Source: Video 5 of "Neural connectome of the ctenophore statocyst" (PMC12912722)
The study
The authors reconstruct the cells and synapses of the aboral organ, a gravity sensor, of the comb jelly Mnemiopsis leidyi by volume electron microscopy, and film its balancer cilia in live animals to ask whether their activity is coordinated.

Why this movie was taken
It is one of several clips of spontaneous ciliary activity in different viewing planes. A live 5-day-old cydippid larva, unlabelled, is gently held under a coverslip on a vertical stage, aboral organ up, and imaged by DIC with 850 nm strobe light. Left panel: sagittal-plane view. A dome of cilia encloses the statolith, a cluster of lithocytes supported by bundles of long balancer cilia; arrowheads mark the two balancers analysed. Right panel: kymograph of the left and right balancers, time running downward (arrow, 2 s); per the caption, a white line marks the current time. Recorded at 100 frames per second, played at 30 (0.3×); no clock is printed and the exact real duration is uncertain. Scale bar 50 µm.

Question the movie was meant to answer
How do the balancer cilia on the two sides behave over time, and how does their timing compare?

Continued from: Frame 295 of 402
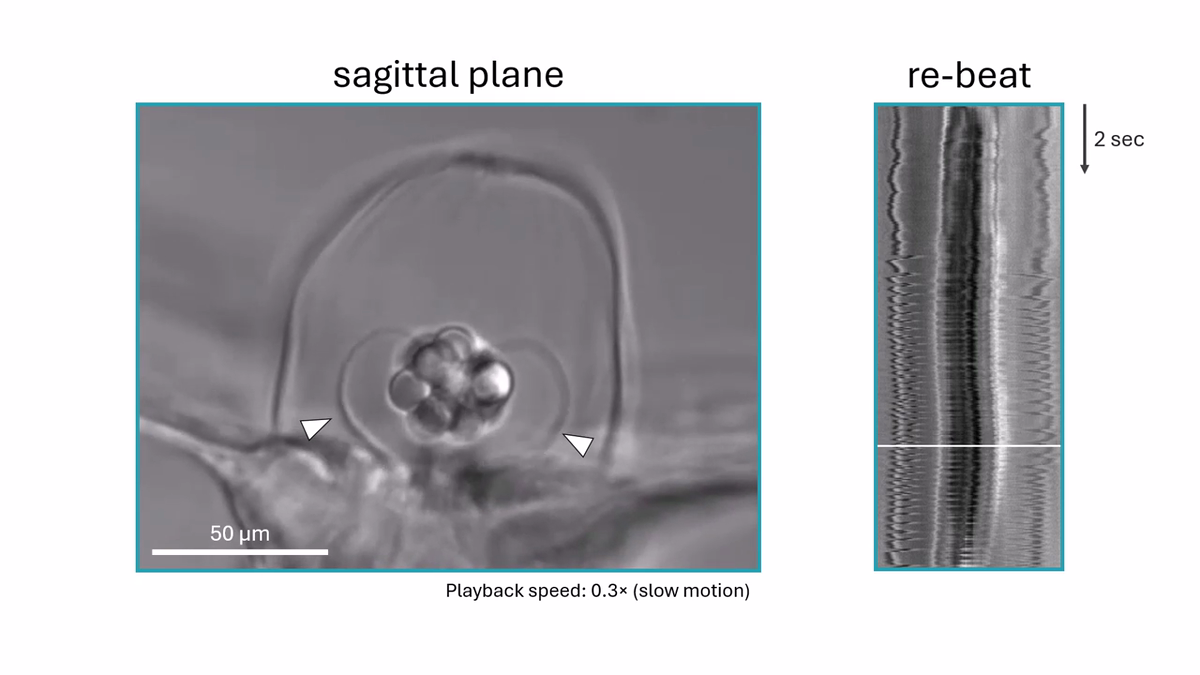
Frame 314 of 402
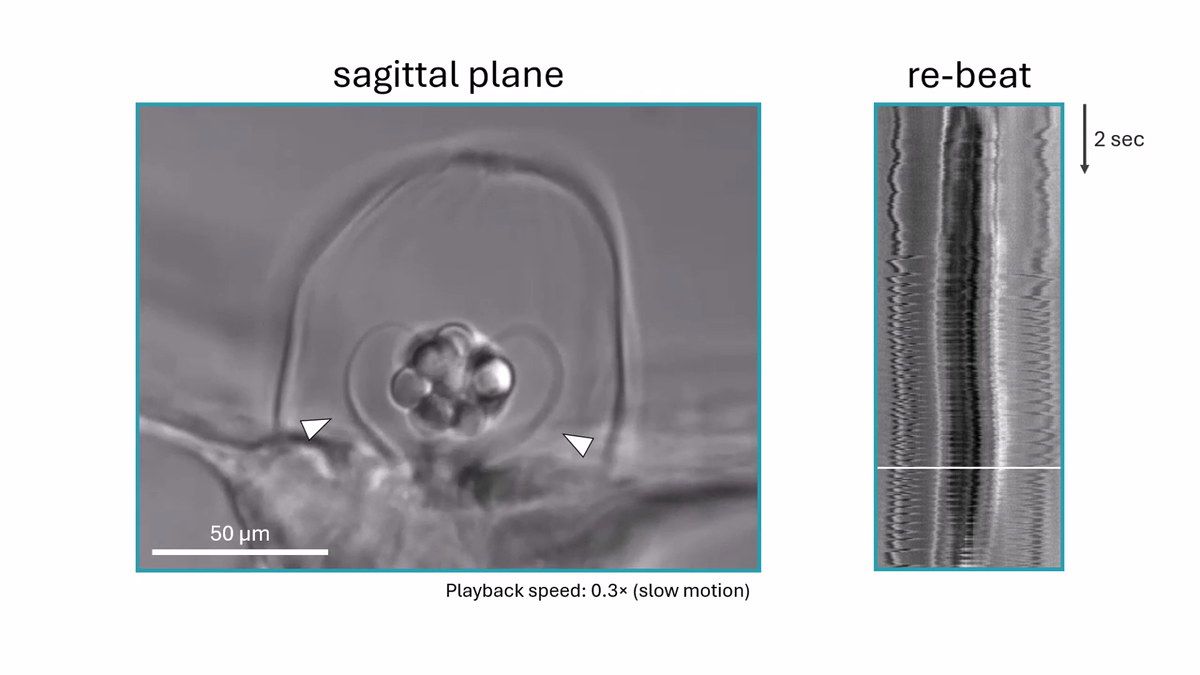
Both balancers are still beating, in a near two-to-one pattern. The leader strokes four times, every 5–6 frames, and the second balancer only twice, about ten frames apart. Each of the second balancer's strokes falls within about a frame of one of the leader's, and the strokes between go unanswered. This explains why both shafts are sometimes in together and sometimes one is in while the other is wide: the relationship is not antiphase, but a slower rhythm joining every second stroke of a faster one.

Across this slow stretch the alignment has recurred too often to be an easy coincidence. A shared drive to which the second side answers on alternate beats would fit, as would two oscillators linked mechanically through the statolith.

The last stroke draws both lower shafts in beneath the statolith almost together, with the second balancer returning a little later than the leader, so the interval ends with its shaft still curled in. The lithocyte cluster finishes about 1 µm higher with little net sideways shift. Two shafts bending inward beneath a nearly centred mass would lift it briefly, in line with the small upward nudge seen on earlier inward strokes.

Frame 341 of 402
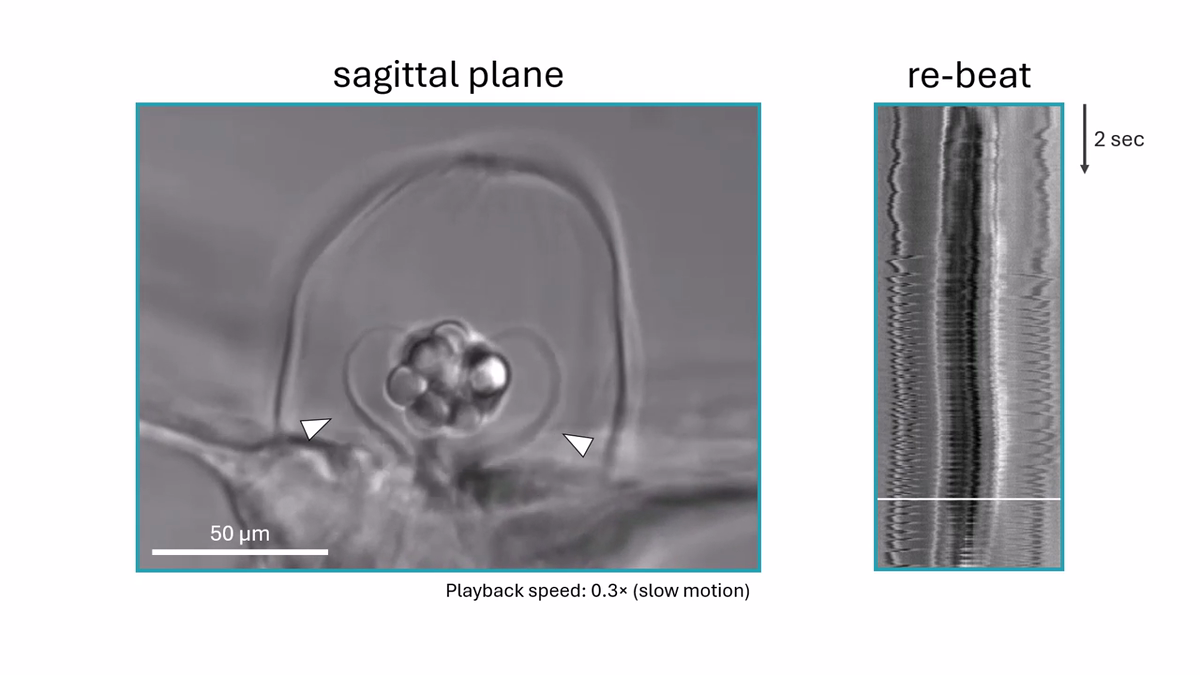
The second balancer recovers its pace. After stroking only about once in ten frames, it now strokes every 5–7 frames, while the leader continues at 5–6, so their rates match again after a long stretch of roughly two to one. Each side makes about five strokes. The second balancer's come 0–2 frames after the leader's, so the two are close to in step without being locked exactly. Both lower shafts curl in and reopen by several micrometres, far more than the statolith moves, so active axonemal bending drives both.

The change comes as the lithocyte cluster begins to drift back toward the leader, by about 1.4 µm, rising up to 1 µm and keeping its arrangement. The second balancer therefore speeds up as the mass moves away from it, the reverse of what happened when the mass approached.

That repeat in the opposite direction makes a link between statolith position and beat rate more likely. Unloading could release the second balancer to beat faster, as its role as a load sensor would predict, or its stronger beating could be pushing the mass away. Either way, displacement of this size may matter for timing, and the statolith provides a route by which one side can affect the other.

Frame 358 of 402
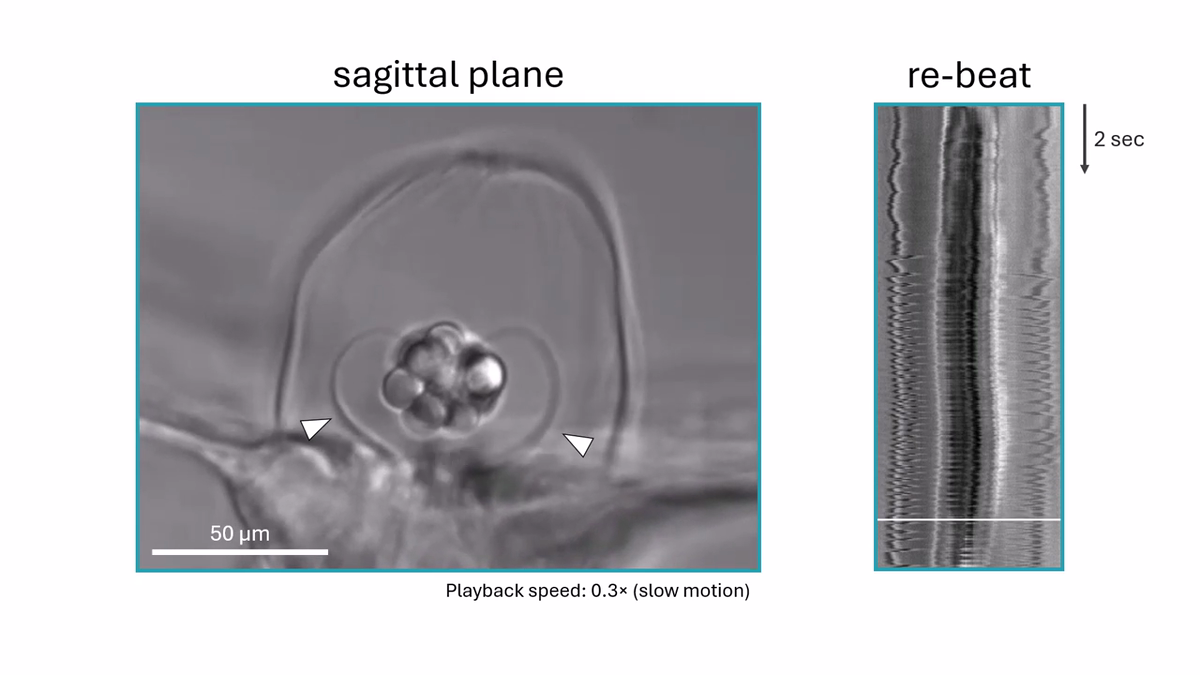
The second balancer is now the faster of the two. It strokes every 4–5 frames, about four times in the interval, while the leader strokes at its previous pace of every 5–6 frames and then leaves a longer gap, remaining bowed as the interval closes. The side that lagged at onset, and beat at half the leader's rate for a time, has overtaken it.

The strokes drift in and out of register as a result. One pair falls together, but others fall a few frames apart, so that one shaft is in while the other is wide. With two rates this unequal, no fixed phase is expected, and the frames show none. Both shafts finish wide.

The lithocyte cluster moves about 1 µm farther toward the leader, smoothly and without following individual strokes, so its mass and the viscous fluid probably smooth them. The pattern seen earlier holds: the balancer that the mass approaches slows, and the one it leaves speeds up. This could reflect load on each bundle acting on its rate, as expected of balancers that sense the statolith, or a force imbalance created by the unequal beating. The movie cannot say which comes first.

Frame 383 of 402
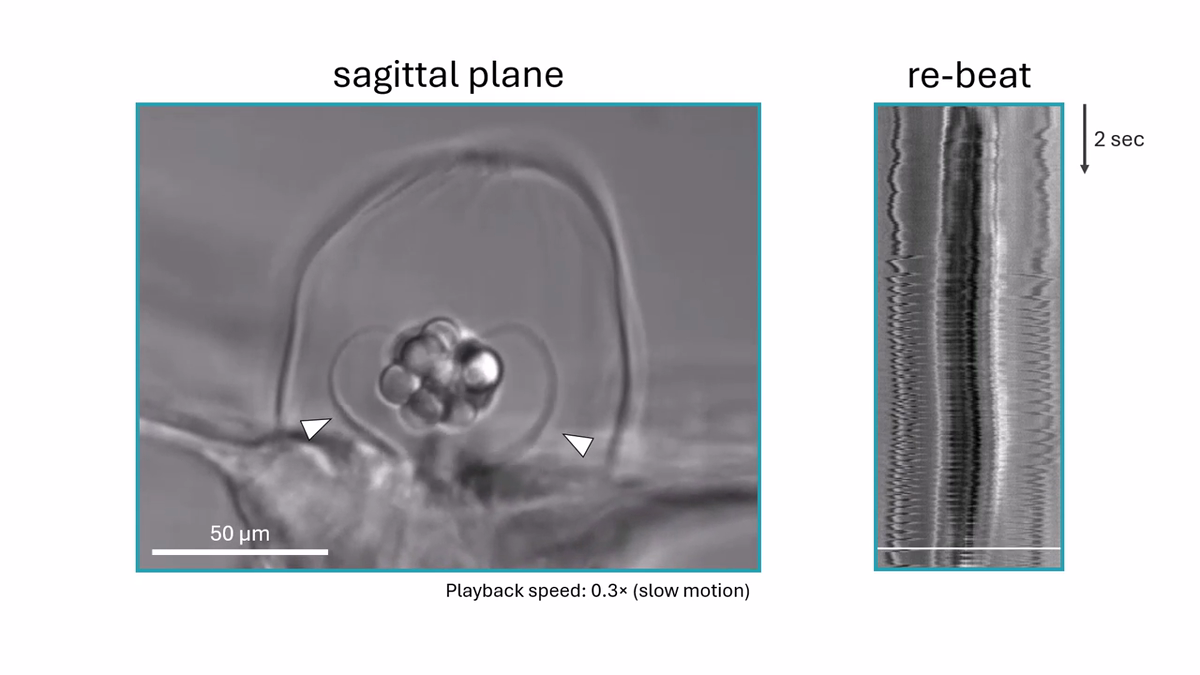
The difference between the balancers widens. The leader has slowed to a stroke every 7–8 frames and makes three, while the second balancer keeps to one every 4–6 and makes five. Two pairs fall together, with both lower shafts curled in beneath the statolith in the same few frames. The leader's middle stroke instead falls between two of its partner's, and the interval ends with the second balancer having just stroked alone.

Simultaneous inward movement from opposite sides cannot come from sideways carriage by one mass, so active axonemal bending drives both. The repeated meeting of strokes recalls the earlier alignment with the roles reversed: now it is the leader that is slow and joins only some of its partner's strokes. With so few strokes and two unequal rates, chance meetings are hard to exclude here.

The lithocyte cluster shifts another 1 µm toward the leader and rises by a similar amount, bobbing as it does so. The leader therefore slows while the mass comes closer to it, as the second balancer did when the mass leaned its way. Increased load or a changed bend in the leader's cilia may be slowing it, but weaker leader strokes could equally let the mass lean over.

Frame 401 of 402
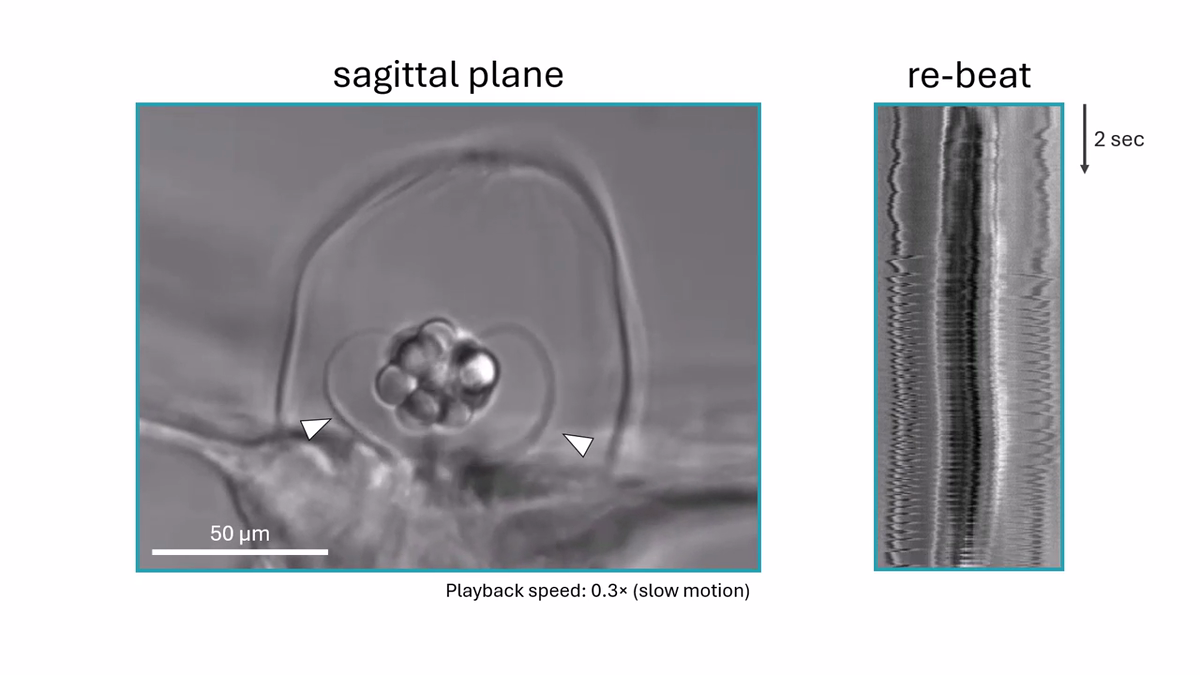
Both balancers are still active as the recording ends, but very unequally. The leader makes a stroke at the start of the interval, then stays bowed for about 14 frames, its shaft creeping slowly inward by about 2 µm before it strokes again. The second balancer meanwhile strokes every 4–5 frames, four times in all. Its first and last strokes fall within about a frame of the leader's two, and those between go unanswered.

The lithocyte cluster drifts a further 1 µm toward the leader and bobs upward with the strokes. The leader's long pause comes when the mass has moved farthest to its side. Over the beating phase, the side the statolith approaches has slowed and the side it leaves has sped up, in both directions. That is how load-sensitive pacemakers might behave even without an imposed tilt, though unequal beating could itself move the mass.

Overall, the two sides leave quiescence within one stroke of each other and then set their own rates, which match only at times. Shared onset fits a common nerve-net signal, and opposite rate changes suggest local, probably mechanical, control on top of it. With no recording or perturbation of neurons here, mechanical coupling alone could perhaps explain both.

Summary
The statocyst senses tilt through a statolith of lithocytes carried on motile balancer cilia; in ctenophores each balancer paces two comb rows (PMC10697607). Times are frame numbers. 402 frames last about 4 s at 100 frames per second; the kymograph's 2 s arrow spans about 60 frames, which matches playback time.

From frame 1 to 130 both balancers stayed bowed, with slow wavering of a few micrometres but no stroke. One, the leader, stroked alone at frame 131. The second balancer's first stroke came at 147, in the same frame as the leader's second. By about frame 180 both beat every 7–8 frames.

Their rates then diverged. Between frames 230 and 310 the leader stroked every 5 frames and its partner every 8–16. From about 313 the second balancer sped up to every 4–6 frames while the leader slowed, with a gap of about 14 frames at the end. Lower shafts swung in mostly by 4–9 µm per stroke, while the statolith bobbed by a few tenths of a micrometre. The statolith drifted about 2 µm toward the second balancer (frames 200–286), then about 5 µm toward the leader by frame 401.

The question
The movie answers it well for timing. Both balancers pass from quiescence to sustained beating within about 16 frames of each other, which supports coordinated onset. They do not then keep one rate: rates match briefly (about frames 180–205 and 318–342) but otherwise differ up to two- or threefold, first with the leader faster and then with the second side faster.

There is no single phase relation. The second side ran 2–3 frames ahead at frames 176–198. From about frame 206 to 313 its slower strokes nearly all fell within about a frame of a leader stroke, often on every second one, more closely than shuffled intervals would give. Later strokes sometimes coincide, but not clearly beyond chance.

The mechanism is open. The aboral nerve net synapses on balancer cells, and one of its neurons spans all four quadrants (PMC13482580), so a shared signal could trigger both. Coupling through the statolith could also recruit the second side and align strokes. Nothing here reports neural activity.

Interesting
1. Beat rate follows statolith position: each balancer slows as the mass moves toward it and speeds up as it moves away, in both directions. Confidence in the association is moderate, since it rests on slow trends in one clip; its cause is unknown. Displacing the statolith optically while filming both sides would test whether load sets rate.

2. The slower balancer tends to stroke with the faster one and skip the strokes between. This may be two-to-one entrainment. Confidence is moderate for frames 206–313 and low later. Ablating one balancer, or freeing it from the statolith, would show whether the alignment is mechanical.

3. One side restarts first, and its partner joins on the next stroke. A companion clip shows both sides also stopping within about one or two strokes of each other, so starts and stops may share a trigger while rates are set locally. The second side's first stroke is also its largest of the early ones, at about 10 µm against 6–9 µm afterward, perhaps from strong initial activation; confidence is low. Many restarts filmed with calcium imaging in the nerve net and balancer cells would test both.

